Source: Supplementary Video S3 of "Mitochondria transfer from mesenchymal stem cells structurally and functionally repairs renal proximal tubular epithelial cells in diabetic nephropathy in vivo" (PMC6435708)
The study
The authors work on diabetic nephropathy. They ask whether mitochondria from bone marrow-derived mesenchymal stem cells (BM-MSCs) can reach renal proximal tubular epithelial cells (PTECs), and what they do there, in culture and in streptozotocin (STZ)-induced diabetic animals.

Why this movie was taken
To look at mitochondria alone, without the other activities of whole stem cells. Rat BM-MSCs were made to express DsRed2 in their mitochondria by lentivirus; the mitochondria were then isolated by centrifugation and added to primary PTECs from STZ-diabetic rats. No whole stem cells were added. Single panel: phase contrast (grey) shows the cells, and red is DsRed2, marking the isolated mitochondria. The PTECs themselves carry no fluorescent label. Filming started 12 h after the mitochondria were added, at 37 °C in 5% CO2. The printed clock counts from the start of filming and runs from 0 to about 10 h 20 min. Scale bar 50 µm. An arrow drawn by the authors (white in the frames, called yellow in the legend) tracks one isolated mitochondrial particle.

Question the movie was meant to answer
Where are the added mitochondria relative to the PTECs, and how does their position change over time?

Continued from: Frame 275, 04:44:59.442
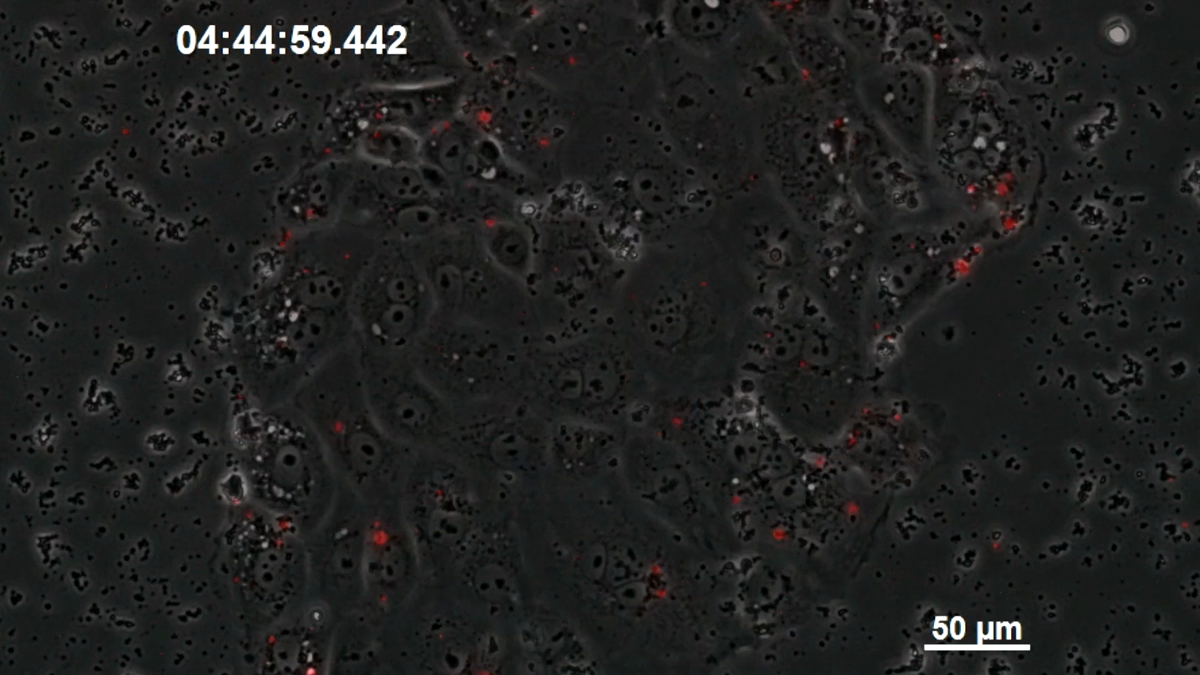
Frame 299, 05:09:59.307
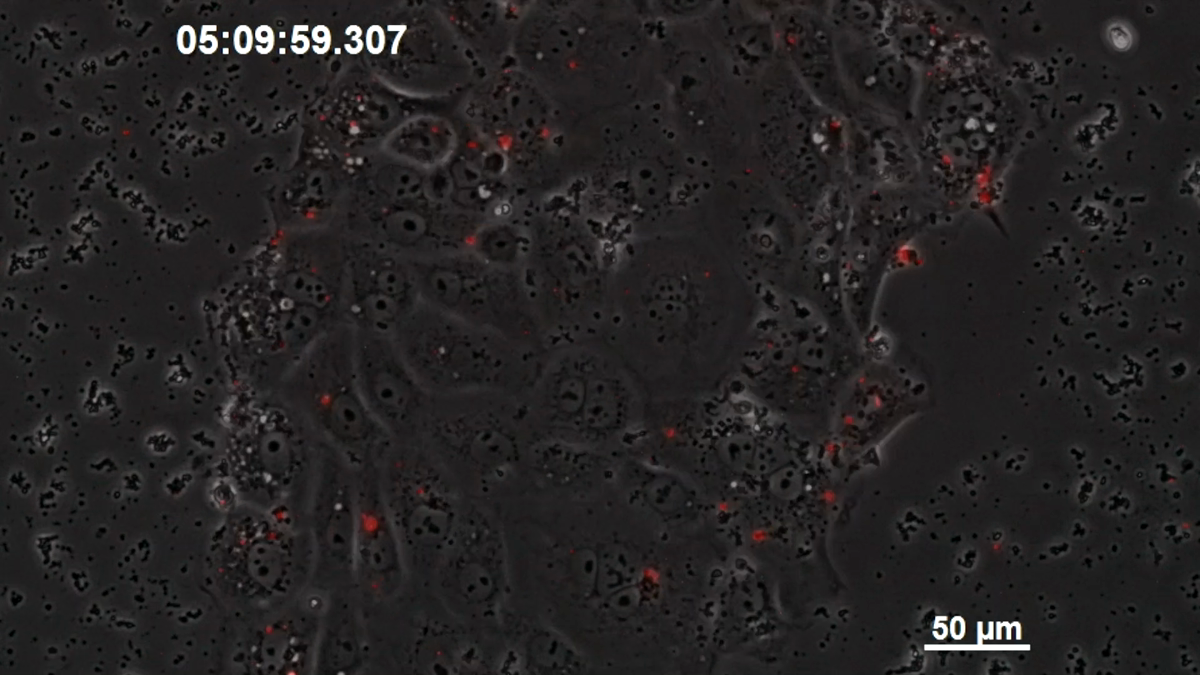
The epithelium keeps contracting along the upper side of its notch, and the mitochondria held there go with it. The corner DsRed2 cluster retreats about 25 µm in 25 minutes at a steady 1 µm/min while its edge changes from straight to concave and bright, as expected for actomyosin tension between fewer adhesions. The granule-rich margin cluster withdraws too, and a dark spike left pointing outward is probably a retraction tail still anchored to the dish.

Below the notch, the DsRed2-bearing cell first spreads a broad lamella and reaches the bright body at the notch's apex by about 5:00. By 5:10 its outer edge has pulled back into a bright, pointed rim. Its DsRed2 spots remain over the shifted, granular cell body rather than the thin lamella, fitting internalised cargo, though not proving it.

A blurred DsRed2 body passes outside the notch at 5:00 without being caught. On the other side of the island the tracked particle moves about 14 µm toward the opposite margin, still close beside its nucleus, so the cells carry their mitochondria in different directions at once.

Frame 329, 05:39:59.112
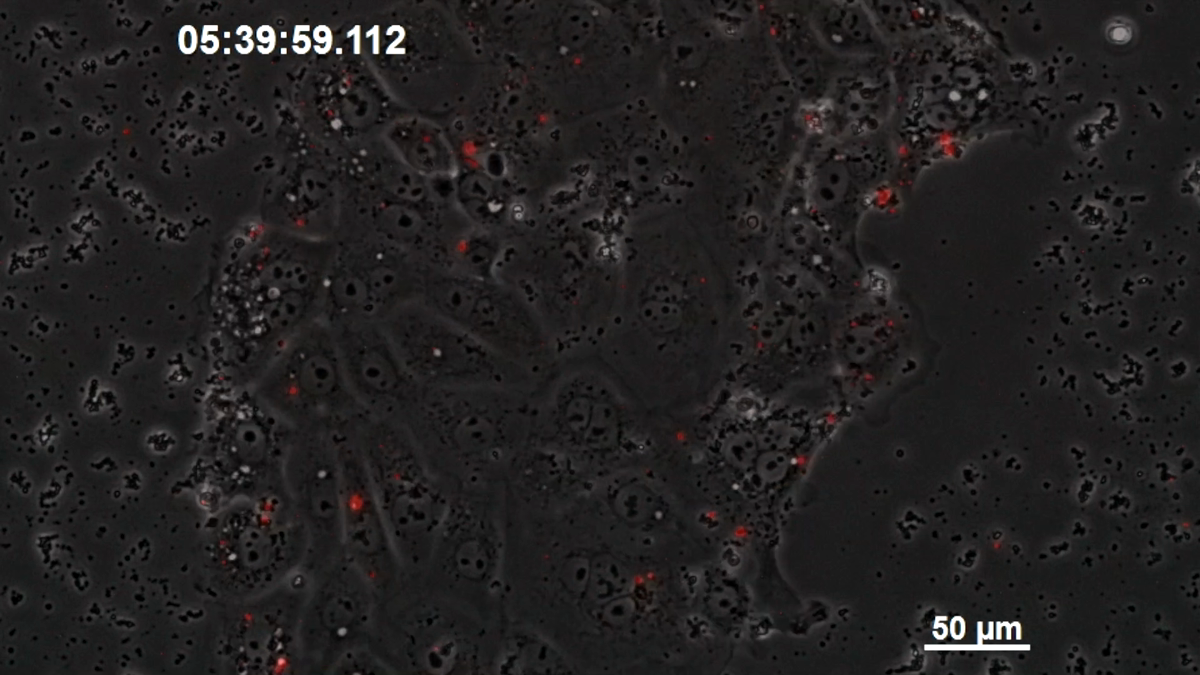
The margin cells around the notch move as a mechanically linked chain, carrying their mitochondria with them. The corner DsRed2 cluster travels about 29 µm at a steady 1 µm/min. The nucleus and DsRed2 spots of the cell below it, and the bright body at the notch apex, move similar distances the same way. Cell junctions probably transmit actomyosin pull along this edge, since the large nucleus deeper inside shifts far less. The granule-rich cluster withdraws about 26 µm and its dark tail disappears, as expected once a rear adhesion releases.

The DsRed2 particle stuck to bare substrate hardly moves throughout: the moving mitochondria are held by cells, not the dish.

In the cell below the notch, the tense bright rim gives way to a broad thin lamella, while small DsRed2 spots remain scattered around its nucleus. That suggests endocytosed cargo, without excluding surface attachment. Farther along, the margin retracts into a concave edge, leaving an extended process, and its DsRed2 spots retreat too. One of them, the particle caught at 3:45, moves about 22 µm and ends about 13 µm from a nucleus.

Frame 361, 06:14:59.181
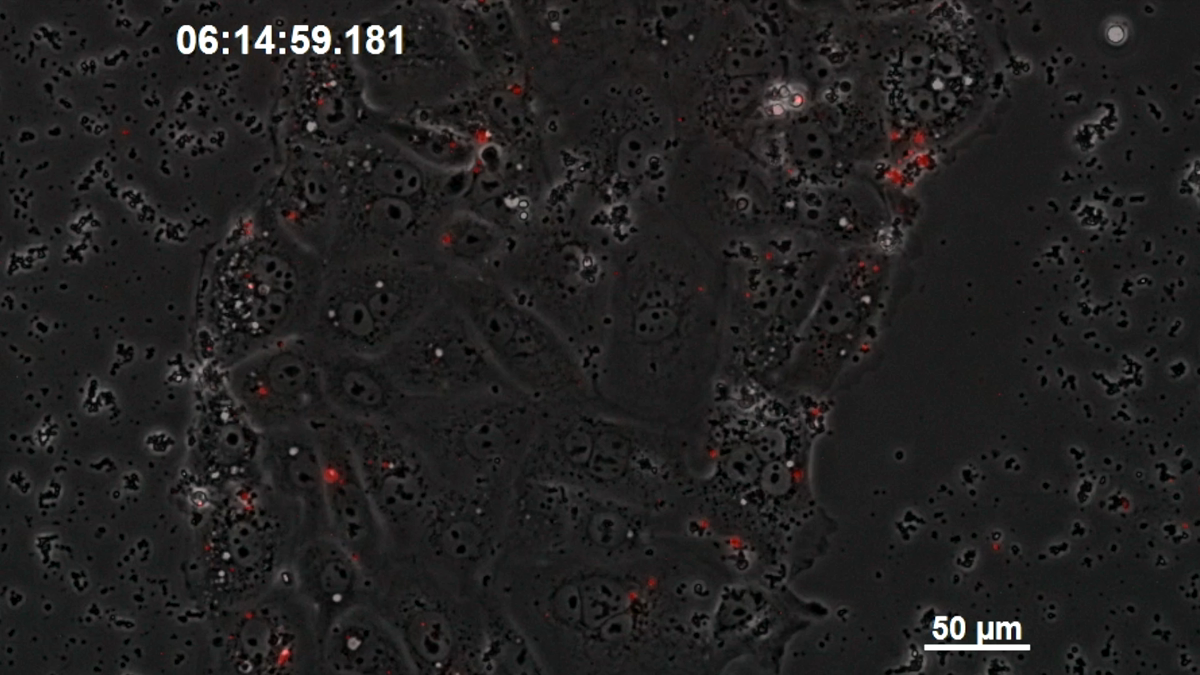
The epithelium closes its notch by drawing the margin cells together, bringing two groups of captured mitochondria side by side. The corner and granule-rich margin DsRed2 clusters approach from about 40 to under 20 µm apart, while the bright body at the apex moves about 20 µm toward them and the edge straightens. Actomyosin contraction along the margin, with some lamellar filling, would explain this. The cell below loses its broad lamella by about 5:55 and elongates along the edge; its DsRed2 spots spread lengthwise with it, fitting cargo held by the cell. The DsRed2 particle on bare substrate stays put.

Behind this edge, a crinkled, phase-bright strip carrying DsRed2 retracts into a rounded, blebbed body by about 5:55. A shrinking or dying cell is plausible. The DsRed2 now coincides with its round, bright compartments, suggesting vesicles or blebs, though overlap cannot prove enclosure.

Farther along, a lamella refills the concave margin, but nearby DsRed2 spots barely move: they stay with the cell body, not its leading edge.

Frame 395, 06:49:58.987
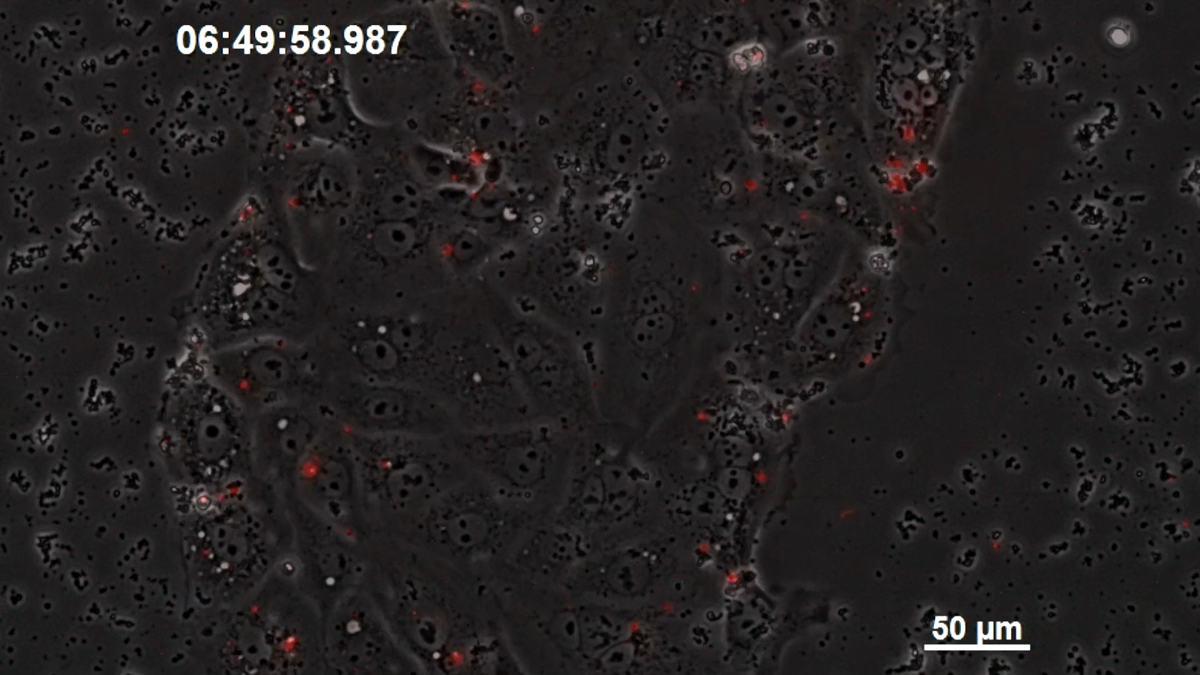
The margin cells keep contracting, and the mitochondria they hold withdraw with them. Farther along from the closed notch, the recently refilled lamella pulls back into a smooth, bright arc by about 6:25, as expected under actomyosin tension. The granular cell behind it narrows, and the DsRed2 particle caught there at 3:45 retreats about 23 µm by 6:35, then starts back. Beside the joined clusters, a protruding cell corner holds until about 6:40, then loses roughly 15 µm within ten minutes, a timing that suggests abrupt adhesion release. The cell below spreads a thin lamella, but its DsRed2 stays near the nucleus. The DsRed2 particle on bare substrate again stays put.

The rounded, blebbed body moves about 25 µm, the same way as a neighbouring nucleus but farther, so it is probably being displaced by migrating cells. It remains compact, consistent with a dying cell or fragment.

At the opposite margin, cells spread outward, and the tracked particle and the large cluster each follow by about 10 µm. A DsRed2 clump seen over the granular cell at 6:40 is gone by 6:50. Another particle has just come to lie over an interior cell at 6:50, too recently to judge.

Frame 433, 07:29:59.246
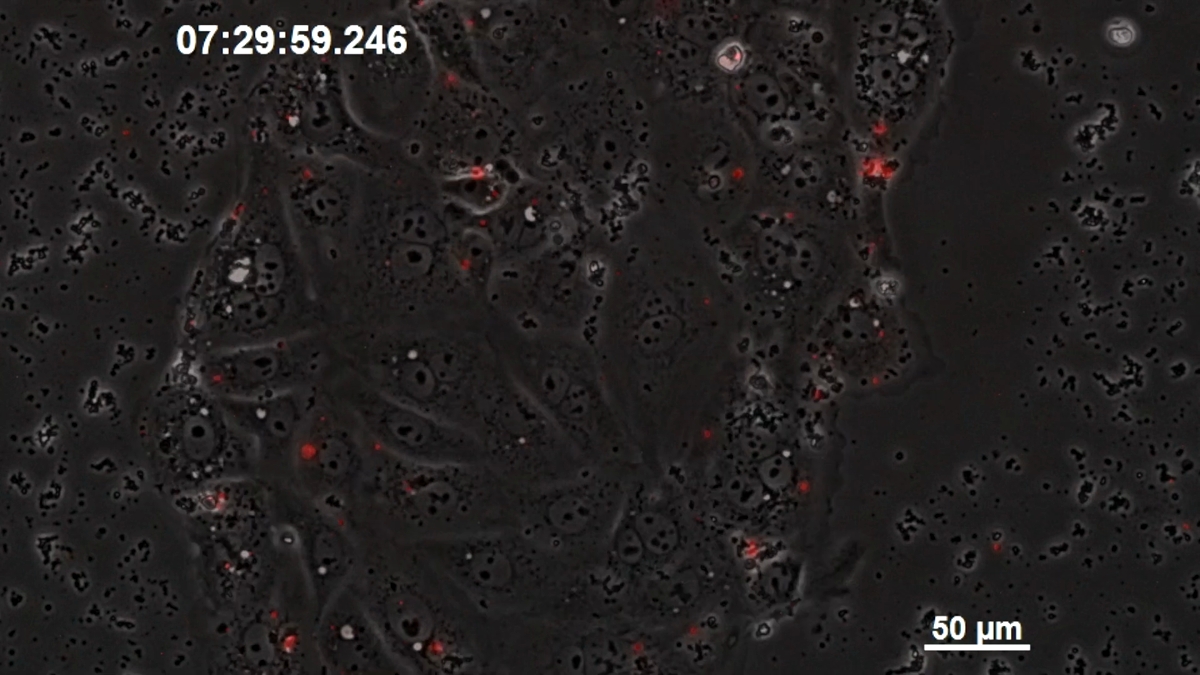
The epithelium shifts toward the stretch of margin that had contracted, moving nuclei and mitochondria together. A thin lamella refills the bright concave edge within about 10-25 minutes, probably by actin-driven protrusion. The granular cell body then follows: its nucleus and the adjacent DsRed2 spot each move about 20 µm outward at a steady 0.5 µm/min. Mitochondria thus track cell-body translocation rather than lamellar advance. Several interior nuclei move 20-30 µm the same general way, suggesting migration coupled through junctions. On the opposite side, the tracked particle moves about 13 µm outward as its cell narrows between two bright edges.

An interior cell makes a capture of its own. The DsRed2 particle that arrived by 6:50 stops there, moving only about 2 µm in the next five minutes, then creeps about 9 µm by 7:30 alongside the refractile body beside it. Retention therefore does not need a free edge.

The joined clusters retreat about 10 µm with the concave edge beside them. The neighbouring cell below spreads outward, rapidly after 7:20, while its DsRed2 spots remain around the granular body. The rounded DsRed2-bearing body stays compact, and the substrate control particle remains fixed.

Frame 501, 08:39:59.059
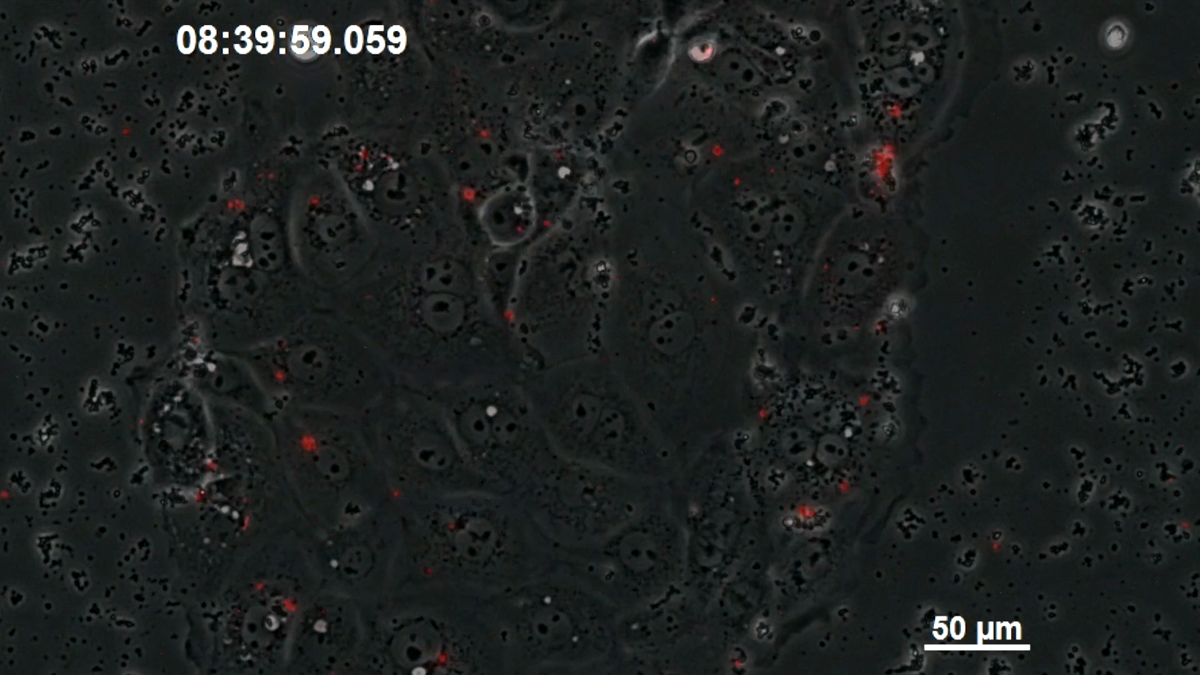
The epithelium reverses direction on the side that holds the tracked particle, and the particle turns back with it. From about 7:40 the pointed end of its cell draws away from the margin; the nucleus moves about 23 µm inward and the particle about 30 µm, ending about 17 µm from the nuclear centre. It follows its cell but is not rigidly tied to the nucleus.

The formerly notched side smooths out as cell bodies move outward and along the margin. The cell below the joined clusters turns back toward them: its nucleus travels about 30 µm at roughly 0.4–0.5 µm/min, with small DsRed2 spots still scattered around it. The joined clusters barely move, even as the concave edge next to them fills between about 8:25 and 8:40, probably by lamellar protrusion. Farther along, a granule-rich cell advances about 25 µm, and the DsRed2 spot beside it about 19 µm.

In the interior, paired nuclei and a nearby DsRed2 spot both shift about 30 µm, while the large cluster toward the opposite side stays beside its nearly stationary nucleus. Mitochondrial movement therefore follows local cell movement. A DsRed2 body over the margin at 8:05 is gone by 8:15, without stable capture. Containment remains unproven.

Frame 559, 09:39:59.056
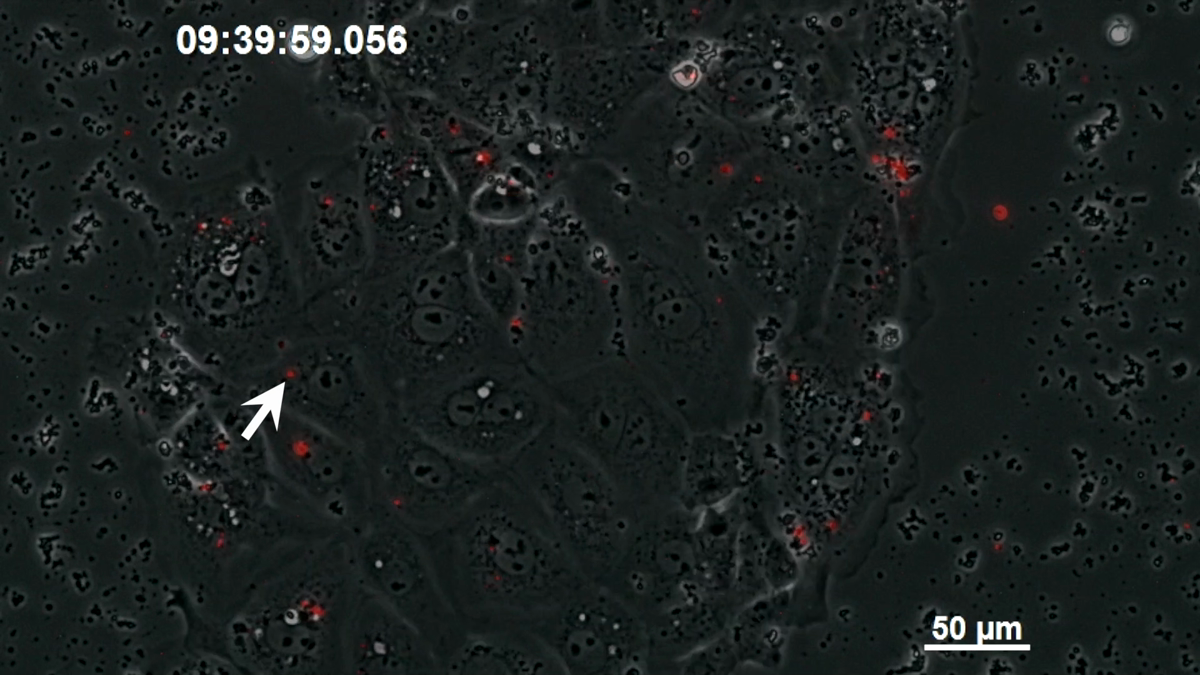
The epithelium keeps long-captured mitochondria beside its nuclei. The returning arrow marks a DsRed2 particle in an interior cell, roughly 20 µm from the nucleus. Followed step by step, it is the particle that landed by 0:20, so it has stayed with one cell for over nine hours. The nucleus shifts about 12 µm and the particle only about 4 µm, so it is not rigidly tied to the nucleus. A perinuclear position fits endocytosis, but apical attachment remains possible.

Near the opposite margin a third cell divides. Its chromosomes line up on a plate by about 9:25, two parallel plates stand about 18 µm apart at 9:35, and a bright furrow cuts between them at 9:40: a normal bipolar division in cells that go on proliferating while they hold donor material.

At the upper margin, cells withdraw and bare ground opens by 9:40; a dark, debris-bearing spike at 9:30 shortens, like a retraction fibre. The neighbouring cell's nuclei and DsRed2 spots move inward together.

A DsRed2 particle arrests on bare substrate by 9:05 and stays fixed, so stopping alone does not demonstrate cell adhesion; subsequent movement with cells is better evidence.

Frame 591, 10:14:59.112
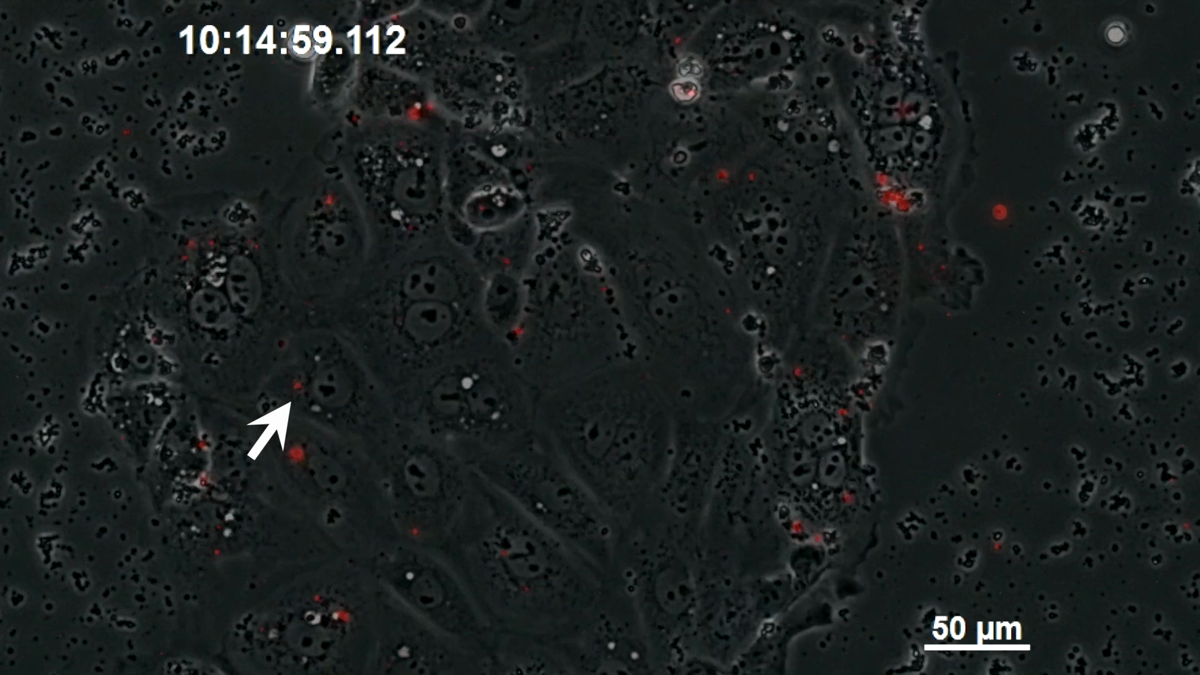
The epithelium ends this stretch still holding the arrowed mitochondrial particle. It lies about 17 µm from its cell's nucleus, after a brief approach to about 10 µm at 10:10, and slides slightly around the nucleus. Such loose perinuclear retention fits an endocytic compartment, and the short excursion could be transport along the cytoskeleton, but apical attachment could behave similarly.

Elsewhere, cell contraction and spreading rearrange the mitochondria. At the retracting upper margin, a bright DsRed2 cluster leaves the side of the lens-shaped, bright-edged body and travels about 37 µm at roughly 1 µm/min, while that body moves only about 7 µm. The cluster probably belongs to a neighbouring contracting cell or is transported within one. On the opposite margin, one lamella withdraws about 16 µm and the nearest DsRed2 spot about 11 µm, as expected under actomyosin contraction. Farther along, a thin lamella containing a few small DsRed2 spots spreads, then its outer edge crumples into a dark, ragged ruffle by 10:15.

The third dividing cell finishes: two dark chromatin masses blur by 9:50 as the daughters flatten. The substrate control stays fixed, and a blurred DsRed2 body over the interior at 10:05 is gone ten minutes later, again without capture.

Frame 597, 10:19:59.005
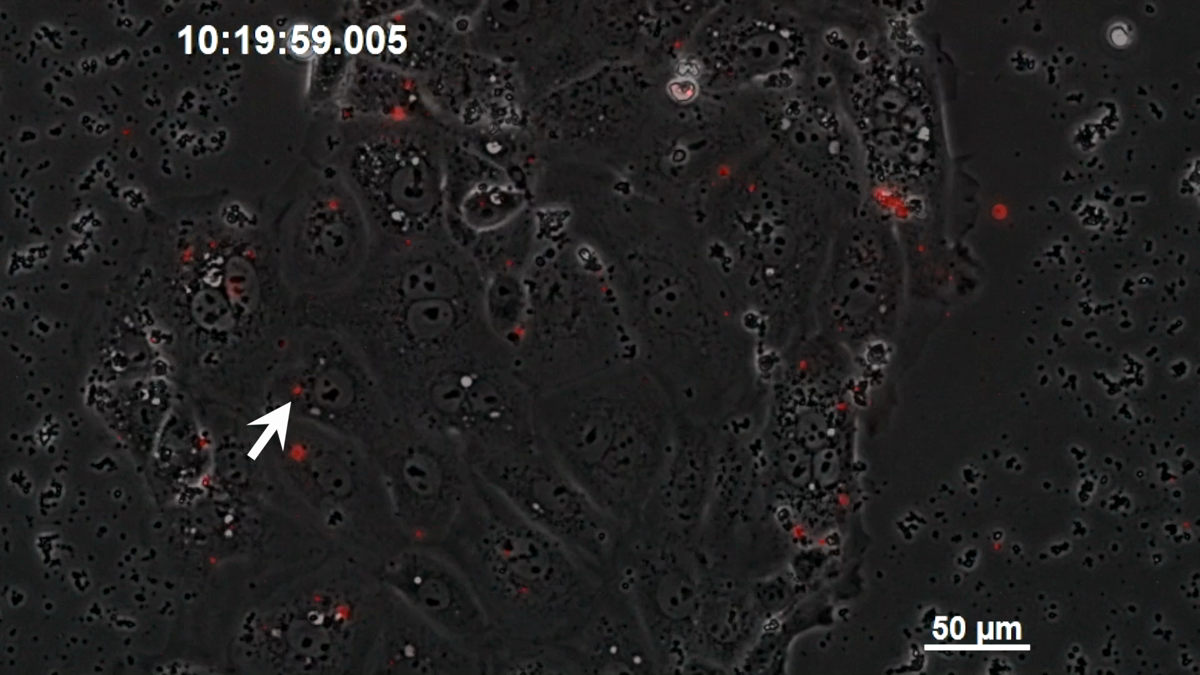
The epithelium retains the arrowed mitochondrial particle to the end: it lies still about 17 µm from the nucleus, and both shift by only a micrometre or two. Its apparent brightening accompanies a rise in red background across the field, so it is not evidence of further accumulation.

At the retracting upper margin, the bright DsRed2 cluster moves roughly 10 µm onward and its two parts separate, probably as contracting cells rearrange their cargo. Diffuse DsRed2 newly covers one nucleus of a binucleate cell. A particle above the cell explains this more readily than nuclear entry, and illustrates the limit of a flat overlay. On the opposite side, the ruffled lamella starts to smooth, with its small DsRed2 spots still in it.

Across the movie, isolated mitochondria reach these cells without whole stem cells present and can travel with them for hours, the tracked one beside the same nucleus throughout. Many also pass without capture. In another cell type, isolated mitochondria were engulfed within one to two hours and then gathered near the nucleus (PMC4190914). Perinuclear retention makes endocytosis probable here too, but neither internalisation nor preserved mitochondrial function is demonstrated.

